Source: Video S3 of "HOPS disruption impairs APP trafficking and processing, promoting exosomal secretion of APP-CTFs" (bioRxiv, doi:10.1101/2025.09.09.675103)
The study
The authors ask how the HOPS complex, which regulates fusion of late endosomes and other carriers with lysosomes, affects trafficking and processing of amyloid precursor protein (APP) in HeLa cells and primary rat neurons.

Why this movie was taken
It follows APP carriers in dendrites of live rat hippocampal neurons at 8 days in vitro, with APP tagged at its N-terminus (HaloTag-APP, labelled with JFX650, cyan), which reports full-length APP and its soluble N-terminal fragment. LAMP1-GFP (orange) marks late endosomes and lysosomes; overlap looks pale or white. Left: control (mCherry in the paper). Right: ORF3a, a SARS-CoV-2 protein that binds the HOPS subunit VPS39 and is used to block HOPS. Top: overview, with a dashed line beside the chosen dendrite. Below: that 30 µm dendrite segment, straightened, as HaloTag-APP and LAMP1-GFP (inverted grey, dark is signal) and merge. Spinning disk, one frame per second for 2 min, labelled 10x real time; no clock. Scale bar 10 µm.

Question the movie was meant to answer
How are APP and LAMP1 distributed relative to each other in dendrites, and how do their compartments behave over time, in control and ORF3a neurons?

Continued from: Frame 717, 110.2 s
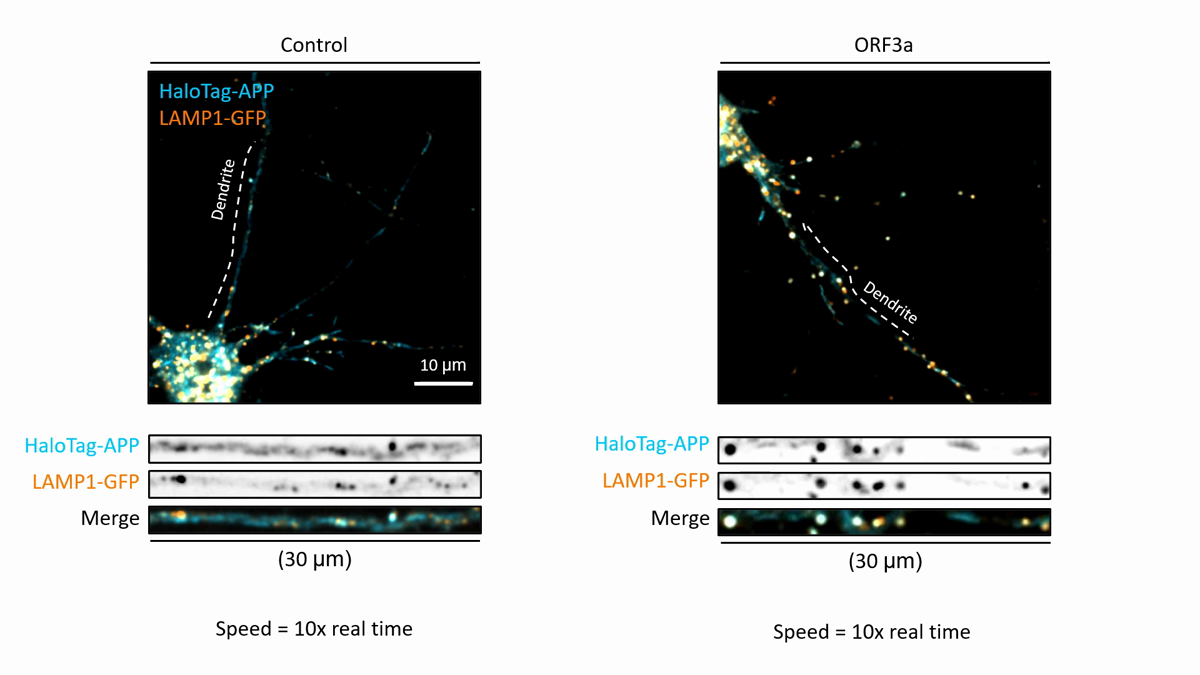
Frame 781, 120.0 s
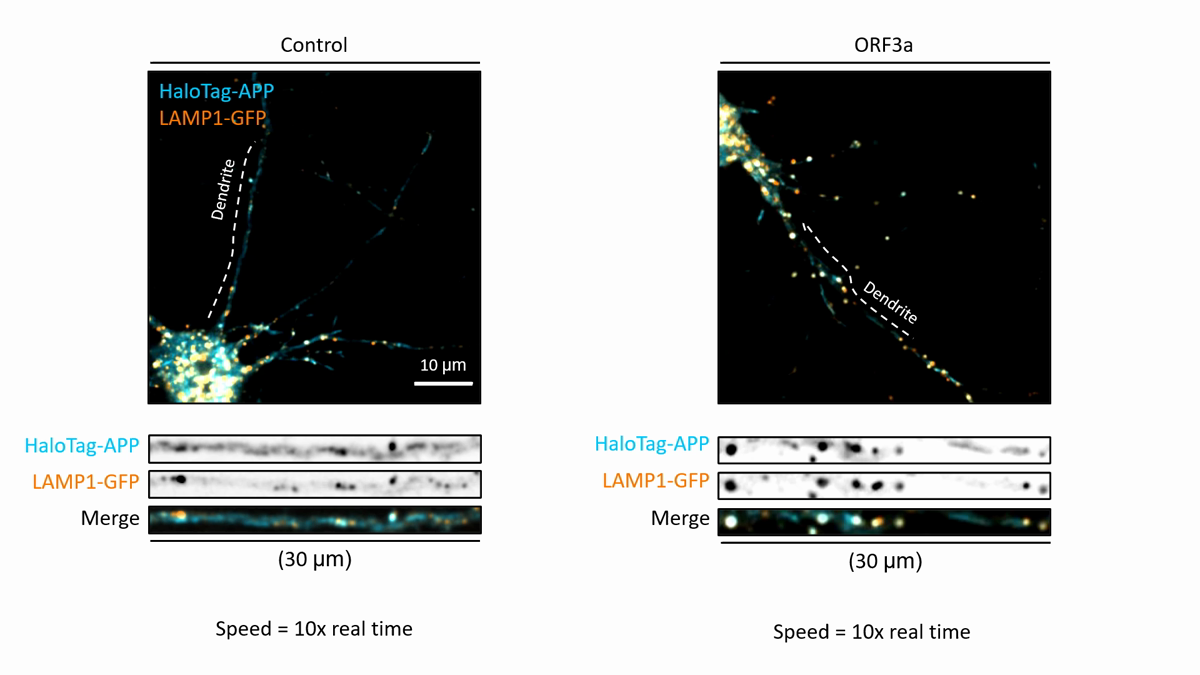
The ORF3a dendrite holds its large endolysosomes in place while a small LAMP1 organelle and LAMP1-poor APP still move around them, so transport is limited selectively. Over the last 10 s or so of biological time a small LAMP1 organelle emerges beside the soma-end body, runs outward about 4 µm at roughly 1 µm/s to near 6 µm, turns back to about 3.5 µm, and creeps outward again. It carries little concentrated APP. Such a fast run and reversal shows that motors can still drive small endolysosomes in both directions.

The APP patch near 22 µm stretches outward by roughly 1.5 µm. A second faint APP stretch spreads on the soma side of the organelle near 28 µm, narrowing the APP-poor gap, and neither carries matching LAMP1. Tubular endosomes, ER or strings of carriers could all do this. Around the 12.5 µm body, diffuse APP shifts toward its soma side while the body itself stays put, suggesting carriers gathering alongside rather than cargo entering it.

The 28 µm organelle stays compact with its outer neighbour distinct. The small double-positive organelle beside the 9.5 µm body also stays separate, so contact there is stable without evident fusion, as expected if HOPS is blocked but not proof of it. The control is still held.

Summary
APP enters dendrites in secretory carriers and endosomes, and some reaches lysosomes when late endosomes fuse with them, the step that HOPS promotes. The two dendrites play in turn, 120 one-second images each: control from about 3 to 58 s, then ORF3a from about 64 to 118 s. Playback is therefore about twice real time, not ten times as labelled.

In the control dendrite, most APP stays in LAMP1-poor, streaky compartments while small LAMP1 organelles move both ways, at a few tenths of a micron to over 2 µm/s, probably on microtubules of mixed polarity. One double-positive organelle about 22 µm from the soma stays anchored to within about 0.1 µm. Others gather beside it (17.8 s), disperse (21.2 s) and pass it (45.8 and 51.1 s). A large LAMP1-rich endolysosome then travels on toward the soma (53.2 to 64.0 s). Encounters generally end in separation, and none clearly ends in fusion.

In the ORF3a dendrite, APP is concentrated in large LAMP1 organelles from the start. These stay within about a micron of their positions (79.4 to 120.0 s), although the one near 17 µm dims in both markers by the end, through bleaching, focus or loss. Around them LAMP1-poor APP rearranges, and small LAMP1 organelles still travel. One leaves the body near 15 µm, passes the 17 µm and 28 µm organelles and reaches the outer end (94.8 and 110.2 s). Others run out and back near the soma end (110.2 and 120.0 s).

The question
The movie answers this partly. Distribution is clear for these two dendrites: about 15% of control APP signal lies over LAMP1, whereas in ORF3a it is nearly half, mostly in large, double-positive organelles (0.0 s, still visible at 120.0 s). Behaviour also differs: control organelles travel, meet and reverse (17.8 to 56.9 s), while the large ORF3a organelles are nearly stationary (79.4 to 120.0 s). ORF3a frames before about 64 s are a held image and say nothing about motility. The companion movie with APP tagged at its C-terminus shows the same contrast: fast LAMP1 runners in the control, fixed large organelles with ORF3a.

This fits APP retained in endolysosomes when HOPS is blocked. One dendrite per condition and movie cannot establish that, or separate failed fusion from poor degradation or from other ORF3a effects reported elsewhere, such as Rab7 hyperactivation (PMC10918171). The tag also cannot distinguish full-length APP from its soluble fragment.

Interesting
1. The control dendrite keeps one APP-rich endolysosome anchored while others visit it. It may be a docking site, near a branch, synapse or ER contact. A second stationary organelle beside it left for the soma after a runner had joined it for about 9 s (17.8 and 21.2 s), so anchoring can be released. I am confident of the anchoring, not of its cause. Test: add synaptic, ER and microtubule markers, and depolymerise actin.

2. Control endolysosomes meet and part, often coinciding for a second or so, and come away with LAMP1 brightness much as before (17.8, 34.8 and 41.5 s) or with APP still different (53.2 s). Fusion may be rare or selective, or the organelles may only pass on separate tracks. I am fairly confident that complete fusion is uncommon here, but brief exchange would be missed. Test: use luminal content-mixing dyes with super-resolution imaging, with and without VPS39 or VPS41.

3. ORF3a immobility is selective: the large bodies stay put while small ones travel, pass them and reverse. Drag, tethering or altered motor recruitment could explain this. My confidence is moderate, because only a few small organelles move and the control's anchored organelle shows that immobility is not unique to ORF3a. Test: relate speed to size across many neurons, compare VPS39 depletion with the ORF3a W193A mutant, which disrupts VPS39 binding (PMC13378056), and recruit kinesin or dynein inducibly.

